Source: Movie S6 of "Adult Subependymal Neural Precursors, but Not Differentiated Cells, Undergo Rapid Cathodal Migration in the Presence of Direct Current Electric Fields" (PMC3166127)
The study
The authors grow neural precursor cells as neurospheres from the subependyma (lining of the lateral ventricles) of adult CD1 mice, plate them on Matrigel-coated glass in a chamber, apply a direct current electric field, and track cell bodies by time-lapse microscopy. They compare undifferentiated precursors with cells induced to differentiate, with and without the field.

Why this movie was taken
It is the differentiated, field-on condition. Neurospheres were kept in the chamber in 1% fetal bovine serum for 69–72 h to induce differentiation; parallel staining showed mostly GFAP-positive cells (astrocytes), with rare nestin-positive precursors. Single panel, greyscale transmitted light, no fluorescent marker. The printed label reads EF On (250 mV/mm); plus (anode) is at left, minus (cathode) at right. Images were taken once per minute; recordings in this group lasted 2.5–8 h, and 1 s of video is 15 min. No clock or scale bar is visible in the frames supplied; exact duration is not stated.

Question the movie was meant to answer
How, if at all, do differentiated cells change position or shape while the field is on, and is there any relation to its direction?

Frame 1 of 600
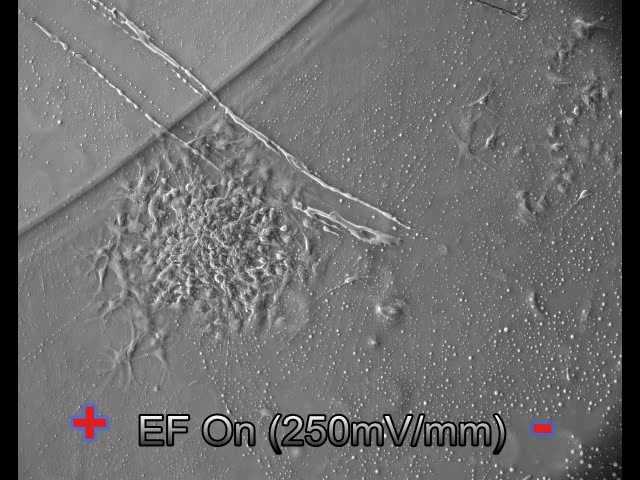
This is a neurosphere that has settled and spread on Matrigel after about three days in serum. Adult subependymal precursors grow as floating clonal balls in mitogens. Serum and an adhesive matrix push them to leave the cycle, attach through integrins and differentiate, here mostly into GFAP-positive astrocytes according to the parallel staining. This transmitted-light view carries no marker, so I can infer identity only from shape.

The colony still has a crowded core of small, rounded, overlapping cells, ringed by flatter cells that have spread outward. On its anode-facing and lower margins, several cells extend branched, stellate processes, as astrocytes would. A looser group of cells and a few isolated ones lie toward the cathode. The processes already point several ways around the colony, so the outgrowth shows no obvious alignment with the field axis at the start.

The experiment asks whether a 250 mV/mm field can steer these cells. In other motile cells, such fields can redistribute charged membrane receptors and polarise PI3K and actin signalling, giving one side a protrusive front. Differentiated cells may lack that response, or be held by broad adhesions and neighbours. One frame cannot show movement; the straight scratch-like lines in the substrate offer probable fixed landmarks for judging it.

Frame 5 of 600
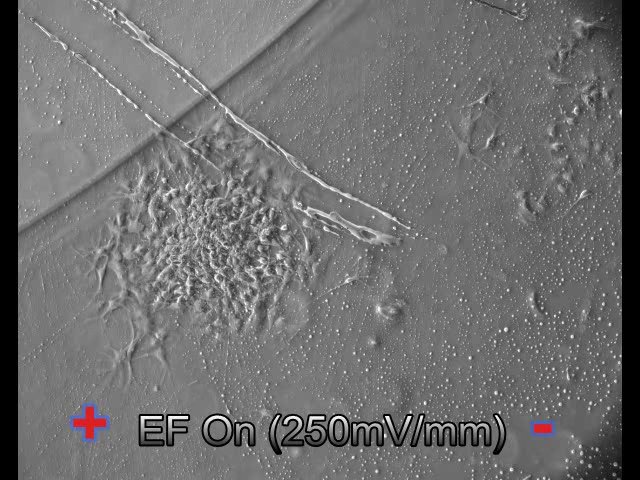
The colony holds its shape and position over these first frames. The stellate cells on the anode-facing margin keep the same processes, the core stays packed, and the isolated cells toward the cathode sit where they were relative to the scratches.

By the stated playback rate this is only a few minutes at most, so it says little about steering. Even motile cells crawling at tens of micrometres per hour would cover only a micrometre or two. The stillness does argue against an abrupt contraction or detachment in this interval: the fine processes have not visibly retracted, so the cells' adhesions to the Matrigel and their cytoskeleton are probably intact under the field. Any receptor redistribution or early actin polarisation would be invisible without a marker.

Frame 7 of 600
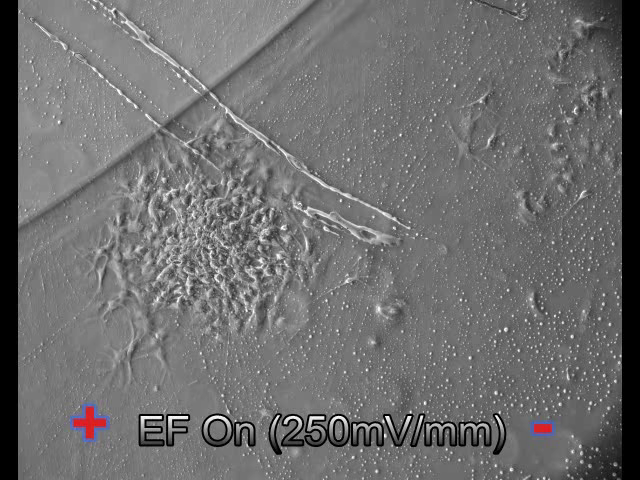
The differentiated cells show no resolvable directional response over this interval, which is only a minute or two at the stated playback rate. The stellate cells on the anode-facing margin keep their branches and their spacing from the scratches, and the packed core and the isolated cells toward the cathode also hold position. The broad, out-of-focus diagonal band shifts slightly against the scratches while the cells do not, so its drift should not be read as migration.

This weighs only against a very rapid change in shape or attachment. Fine processes can keep their outline while actin turns over inside them, and a slow bias in protrusion would need many more minutes to move a cell body. It is therefore too early to tell cells that do not respond to the field from cells that respond slowly.

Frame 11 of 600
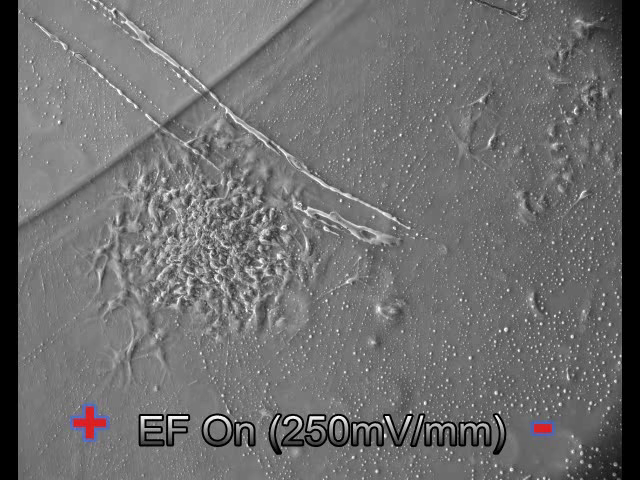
The differentiated cells still show no net displacement toward either electrode over what is probably two to three minutes. The margin keeps its distance from the scratches, and the isolated cells toward the cathode also stay in place.

The cells are nevertheless active. Outlines change slightly among the crowded core cells, and the cells of the anode-facing margin change about as much for their contrast, although they keep their branches. The bare substrate and scratches barely change over the same interval, so this is cell activity rather than a focus or illumination shift across the field. Ruffling, jostling and small adjustments of cell edges would all look like this, and need only local actin turnover and no travel.

Because core and margin are active together, nothing yet suggests that matrix adhesions freeze the spread cells while the rounded ones move. The activity has no visible bias along the field axis, so I would not call it a response to the field.

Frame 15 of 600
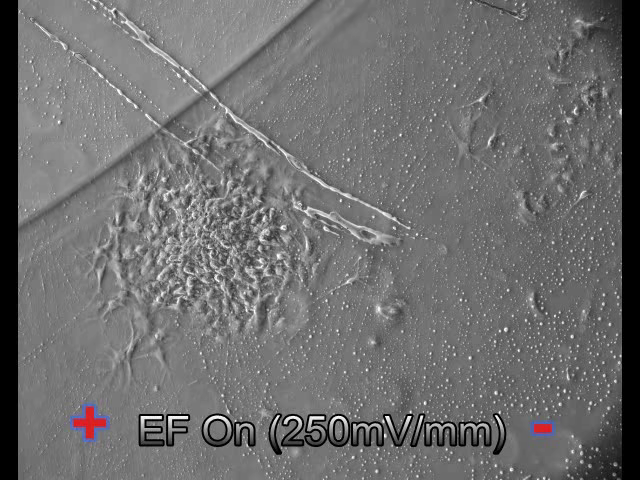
The whole colony is restless while it stays put. Over what is probably two to three minutes, the outlines of several small, rounded core cells change again, including on the core's cathode-facing shoulder. Cells on the anode-facing margin keep their main branches but also alter their edges, by at least as much relative to their contrast. The scratches stay equally sharp and the bare substrate hardly changes, which makes a general focus shift unlikely.

The cells are probably ruffling, blebbing or shifting against one another through cortical actin and myosin activity, which can reshape a cell in minutes without moving it anywhere. The changes have no consistent direction along the field axis, and neither the colony border nor the isolated cells toward the cathode advance. The activity therefore shows that cells in both core and margin are still mechanically active, but it is not evidence of galvanotaxis.

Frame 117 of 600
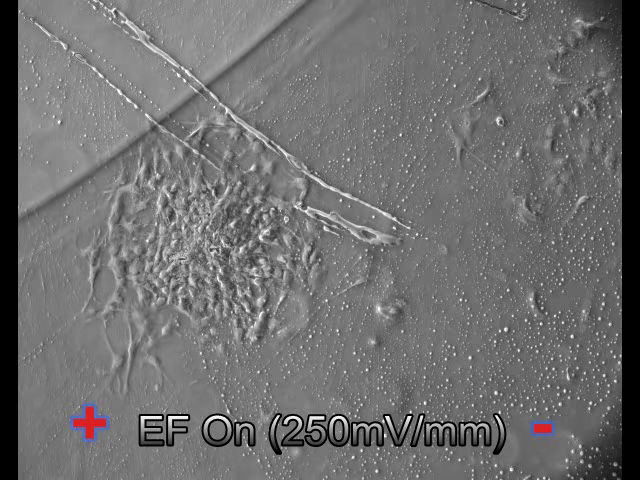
The colony is loosening and flattening, with its cells remodelling their contacts rather than travelling together toward an electrode. Over probably about an hour, gaps have opened among the cells on the anode-facing margin, where some now form thin cords and branched shapes. Other cells have lengthened toward the scratches, one arching between them. The anode-facing margin shifts outward and the core shifts slightly the opposite way, each by a fraction of a cell width, while the scratches stay fixed. This suggests spreading, as adhesion to Matrigel and actin-driven protrusion pull cells out of the pile. Spreading of this kind is common for plated neurospheres and needs no field.

Toward the cathode, one isolated cell is clearly motile. It stretches into a spindle lying across the field, then draws in its processes, moves on and becomes compact, refractile and rounded. By now it lies about two of its own widths from its start, mostly across the field and slightly toward the cathode. Rounding could mean weak adhesion between crawling steps, entry into mitosis or early death; no daughter cells are visible. Its neighbours stay near their sites, so one cell moving mainly across the field is weak evidence for galvanotaxis.

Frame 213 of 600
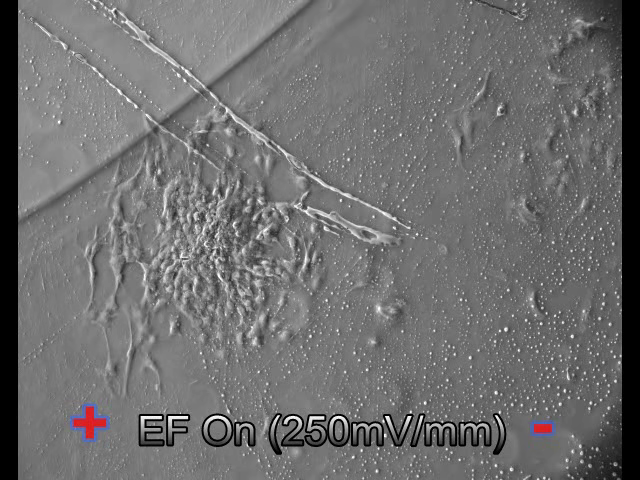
The colony is separating into a packed core and an anchored outer ring, probably because contractile, mutually adhesive core cells pull inward against marginal cells held to the Matrigel. Over roughly another hour, the core's anode-facing edge has drawn inward, leaving a wide clear zone crossed by a few thin bridges. The outermost branched cells stay near their old positions, many drawn into slender cords. A smaller gap has opened inside the cathode-facing rim. My earlier reading of simple flattening therefore looks incomplete: the core is now consolidating.

The retreating anode-facing edge could hint at a cathodal bias, but the cathode-facing rim has not clearly advanced, and many lower core cells lie radially rather than along the field. Inward tension fits better, though a weak field effect remains possible.

Toward the cathode, the rounded cell has respread into a teardrop, crawled about another cell width across the field, and drawn out a thin process behind it. A cell that respreads and moves on without dividing was probably only rounding between steps; mitosis and death both fit poorly. A stellate neighbour has lost its long process, probably by retracting it, and is narrowing across the field.

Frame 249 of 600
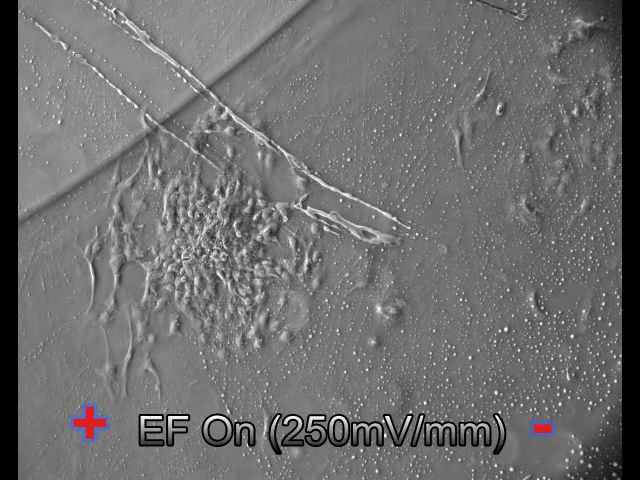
The colony seems to have settled close to a mechanical balance: core cells keep rearranging, but the core as a whole barely moves. Over roughly 20 minutes, individual cells change outline and swap contacts within the pile, while its border keeps nearly the same distance from the scratches. The clear zone on the anode-facing side persists, and the bridges to the outer branched cells still hold. One bridge has a smooth concave edge, the shape expected of tissue stretched between fixed adhesions, which supports inward pull by the core against anchored marginal cells. The consolidation I described earlier has therefore slowed, and no steady drift toward the cathode follows from it.

Toward the cathode, the isolated stellate cell has condensed into a slim spindle lying across the field, without leaving its site, probably by retracting its side edges. The motile cell beside it pauses: it hardly moves, and its thin trailing process fades while its body stays oval. Pausing while keeping a spread, asymmetric shape fits a weakly attached but living cell better than one that is dividing or dying.

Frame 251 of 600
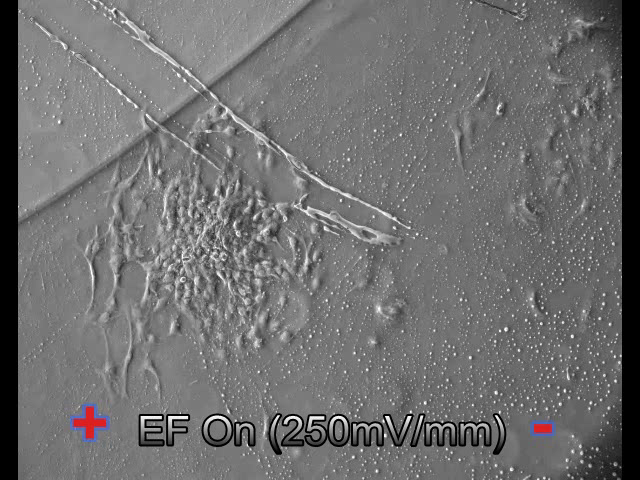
The colony keeps its mechanical balance over what is probably about a minute. The core border, the smooth concave bridge on the anode-facing side and the slender outer cords all hold their places relative to the scratches, and the isolated cells toward the cathode do not move measurably. The bridge has neither snapped nor recoiled, so tension between the core and the anchored cells, if that is what shapes it, is still being borne by intact adhesions.

A stellate cell in the clear zone on the anode-facing side now shows its short, radiating processes more distinctly, pointing several ways rather than along the field. Its body has not moved, and other fine detail also looks crisper, so sharper imaging explains this better than new outgrowth. Its branched shape fits an astrocyte, though without a marker that remains an inference. So short an interval cannot test for slow migration.

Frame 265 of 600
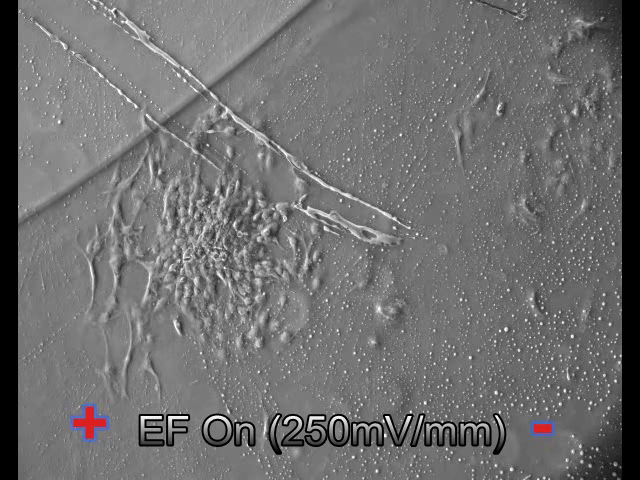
Individual cells are reshaping while the colony as a whole stays in balance, over what is probably about eight minutes. Below the core, toward the anode, one blurred cell sharpens into a compact, bright-edged spindle within the first two or three minutes and then holds that form. It has probably drawn in its thin margins and thickened through cortical contraction, without leaving its site.

At about the same time, a small ring-like profile in the lower anode-facing core disappears, while on the cathode-facing side of the core's centre a small bright profile opens into a clear ring with a short stalk beside it. These could be blebs retracting and swelling, or rounded cells or vesicles shifting at the surface of the pile; no daughter pair marks a division. Neighbouring core cells do not sharpen in step, so a general focus change does not explain either event.

The concave bridge and its core-side strut persist, so the tension I proposed is still being borne. The outer cords, core border and isolated cells toward the cathode keep their distances from the scratches: local contractile activity continues without detectable directed migration.

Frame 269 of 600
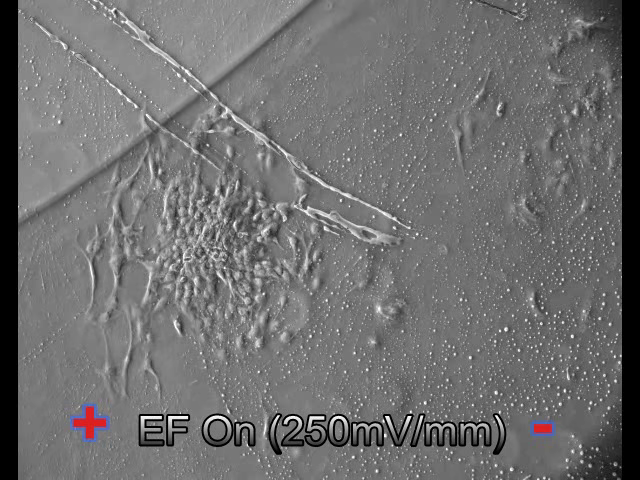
The colony stays in mechanical balance over what is probably about two minutes, with no resolvable net movement of its cells toward either electrode. The core border, the slender outer cords and the isolated cells toward the cathode keep their distances from the scratches. The concave bridge on the anode-facing side also holds its curve, so its anchoring adhesions have not given way.

The compact spindle below the core keeps its elongated, bright-edged form at the same site. It has neither respread nor rounded up, so its shortening looks like a held contracted state rather than a passing ruffle, though two minutes is a weak test. Actomyosin tension balanced by the remaining adhesions could maintain that shape.

Small contrast changes among core cells and around the stellate cell are too slight to separate from focus variation. This stillness neither supports a field response nor excludes a slow one.

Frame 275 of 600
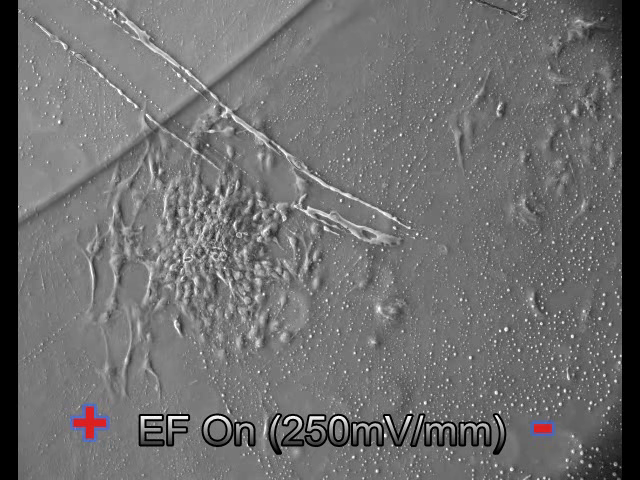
The colony stays in mechanical balance over what is probably three to four minutes, while one spot in the core shows local surface activity. On the cathode-facing side of the core's centre, the small ring that opened earlier, faint at the start of this interval, becomes distinct again within a minute or so. It keeps its place and its short stalk, and does not pair with a second profile. A small change in height would dim and sharpen it in this way. It has now lasted for more than ten minutes, long for a bleb, so the rounded top of a cell perched on the pile, or a stable vesicle, is more likely. Another ring vanished from the lower anode-facing core as this one opened, so such structures occur on both sides, and this one's position is no sign of cathodal polarity.

The anchored ring of cells remains quiet: the concave bridge, outer cords and compact spindle hold their shapes, and the isolated cells toward the cathode keep their places relative to the scratches. Directed migration is still not detectable.

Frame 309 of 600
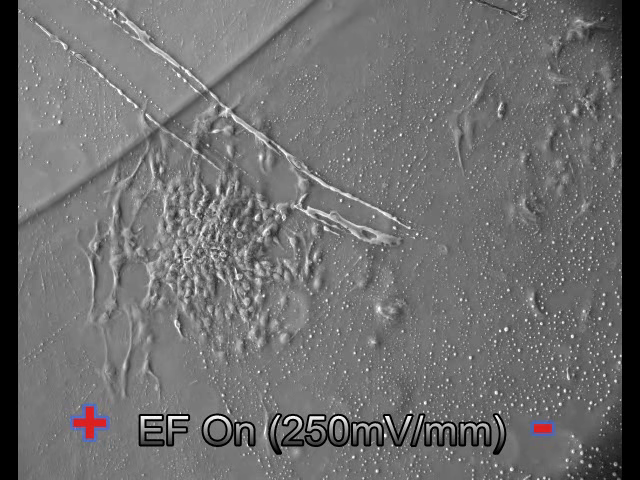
The core cells keep exchanging contacts and changing outline while the colony stays in mechanical balance, over what is probably about 20 minutes. Individual profiles through the core's middle and lower parts differ from before, but its border has not moved appreciably from the scratches. The clear zone, concave bridge and outer cords on the anode-facing side remain, so the anchoring adhesions probably still bear tension while cells turn over contacts inside the pile.

The small ring on the cathode-facing side of the core's centre persists in place throughout. A bleb would be expected to be drawn back by its re-forming cortex well within this time, so a rounded or dying cell, or a stable vesicle, fits better.

Between the scratches, one bright, narrow cell body slides a short way along a thin strand toward the flatter cell it connects to, and broadens slightly, staying refractile. The compact spindle below the core stays at its site, as do the isolated cells toward the cathode. Local remodelling continues without detectable net movement toward either electrode.

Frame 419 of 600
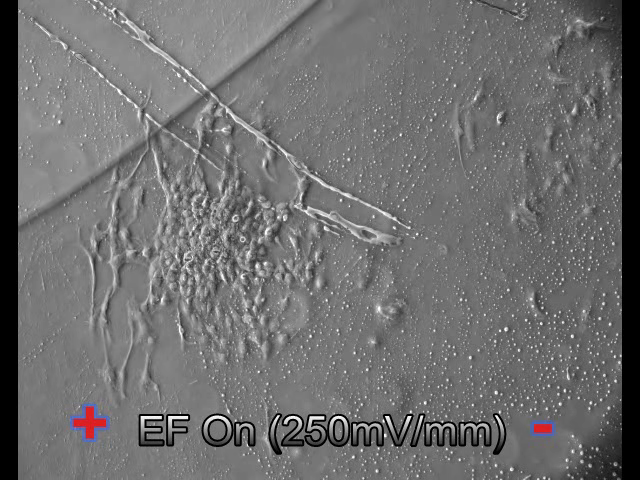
The colony keeps its place but rebuilds its anchors, with tension now running more strongly between the core and the scratches. Over probably a little more than an hour, loose elongated cells on its upper anode-facing side have become long, straight cords that meet at one scratch. Cells probably gripped the ridge through adhesions and drew tight by actomyosin contraction, and the cords run across the field axis rather than along it. The core looks more rounded, while its lower fringe has reached outward with its cells lying radially, so neither end suggests cathodal steering. A second, larger ring has rounded up in the core near the first, which persists; it is probably another cell rounding at the surface.

The concave bridge has thinned to a narrow link, so that anchor was remodelled. The compact spindle below the core has lengthened into a slim cell, so its contracted state was temporary, not held as I suggested.

Toward the cathode, the motile cell has turned back. It lengthened across the field, moved most of a cell width the way it came, trailing a thin process, and became compact again, undivided. Reversing across the field shows motility without steering, and the cathode-facing rim has not clearly advanced.

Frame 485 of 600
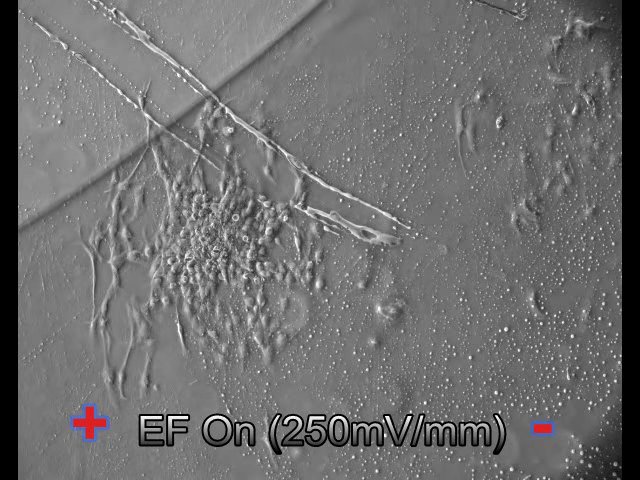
The colony's anchors hold over probably about 40 minutes, while cells in the core start to look rougher and more separate. The straight cords still meet at the same point on the scratch, so their adhesions and actomyosin tension are probably near balance rather than still tightening. The middle of the core looks somewhat more granular, and rounded cells stand apart on its cathode-facing shoulder. Blebbing or fragmenting cells in a crowded, low-serum pile could produce this; secreted vesicles or a change of height within the pile could too, and death needs a marker.

Between the scratches, a bright cell with short processes has drawn them in and become a compact, refractile body, perched against a flatter cell at the same site, probably by losing adhesion.

Toward the cathode, the motile cell continues slowly back across the field and extends a thin process in the direction it is moving. An elongated neighbour has withdrawn its long process and become compact without leaving its site. Remodelling continues without any shared movement toward either electrode.

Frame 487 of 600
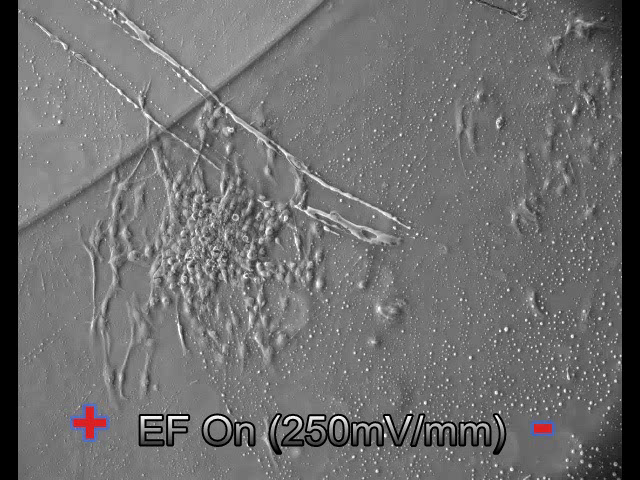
The colony keeps its mechanical balance over what is probably about a minute, with no cell resolvably displaced toward either electrode. The straight cords still meet at the same point on the scratch, and the slender anode-facing cords keep their attachment points and branching. Their adhesions are therefore still bearing whatever tension the core exerts, with no recoil. One image in this interval is blank, but cells on either side of it match closely, so it hides no lasting jump in position or shape.

The small rings in the core persist in place, which again fits stable rounded cells or vesicles better than short-lived blebs. The granules in the middle of the core persist too. All fine detail is crisper after the blank, on the bare substrate as much as on the cells, so their sharper look says nothing about fragmentation or death. The compact cell between the scratches and the isolated cells toward the cathode are unchanged.

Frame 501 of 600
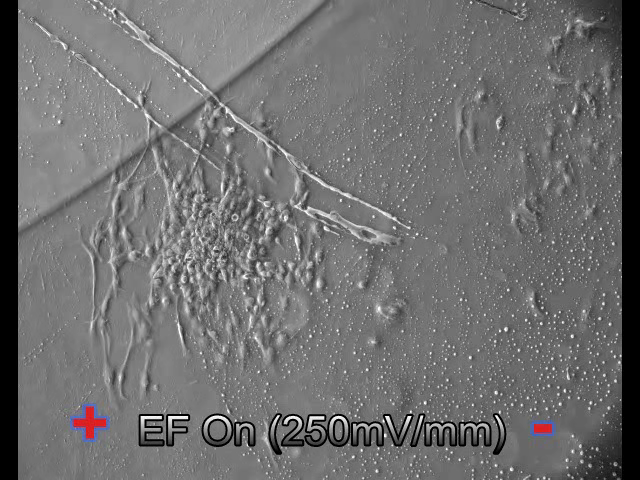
The colony stays in mechanical balance over what is probably about eight minutes, while one poorly attached cell shows local shape activity. Between the scratches, the compact, refractile cell loses its smooth ring-like outline early in the interval and stays broader and more irregular, without leaving its site. It is probably blebbing or pushing out short protrusions as cortical tension and adhesion shift. This weakens the idea that it had simply become inert after drawing in its processes, although a dying cell can also bleb, and no marker separates recovery from death.

The straight cords still fork just below the same point on the scratch, so their adhesions continue to bear tension. Both rings in the core persist, and the softer look of their neighbours matches a general loss of fine detail. The outer cords, core border and isolated cells toward the cathode hold their places, so there is still no detectable directed movement.

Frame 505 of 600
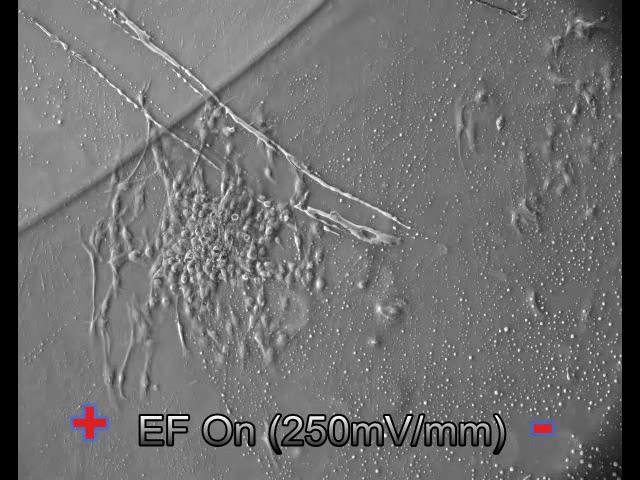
The colony stays in mechanical balance over what is probably about two minutes, with no cells resolvably displaced toward either electrode. The straight cords still fork below the same point on the scratch, and the slender anode-facing cords keep their branches, so adhesions continue to bear the tension.

The poorly attached cell between the scratches keeps its broad, irregular outline. It has neither rounded up again nor respread, which fits a lasting change in shape better than a brief bleb, though two minutes is a weak test.

In the core, the larger ring persists unchanged. The smaller ring just below it, on its cathode-facing side, is the older of the two and becomes crisper again without leaving its site. It has dimmed and sharpened before, so a slight change of height or focus explains this better than new rounding. Neither ring travels, so surface changes in the core still give no sign of field-directed movement.

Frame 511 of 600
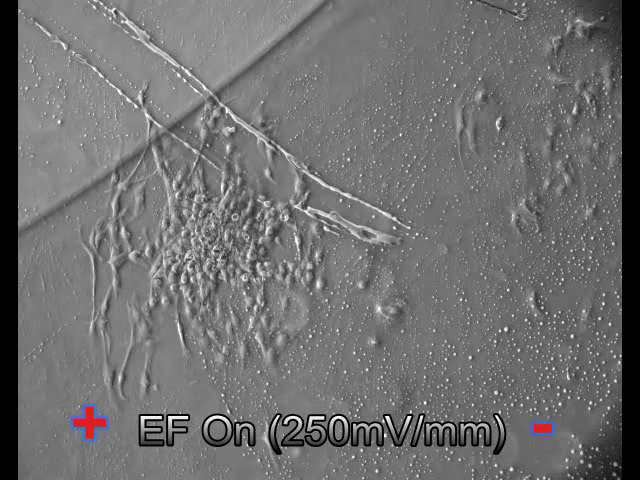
The colony stays in mechanical balance over what is probably three to four minutes, with no cells resolvably displaced toward either electrode. The straight cords still fork just below the same point on the scratch, and the slender anode-facing cords keep their branches. Their adhesions therefore still carry the tension between the core and its anchors. The poorly attached cell between the scratches keeps its irregular outline, which again fits a lasting change in shape.

In the core, the larger ring persists, while the smaller, older one below it softens and sharpens again at the same site. This repeated flicker favours small changes in height or focus over any real change in the structure.

Toward the cathode, the motile cell is lemon-shaped rather than round: its pole facing the way it has been moving tapers to a point and carries a thin process across the field. It is undivided and barely moves, so it is probably holding an adhesion ahead of it rather than dying. Its neighbours do not move, so there is still no sign of steering.

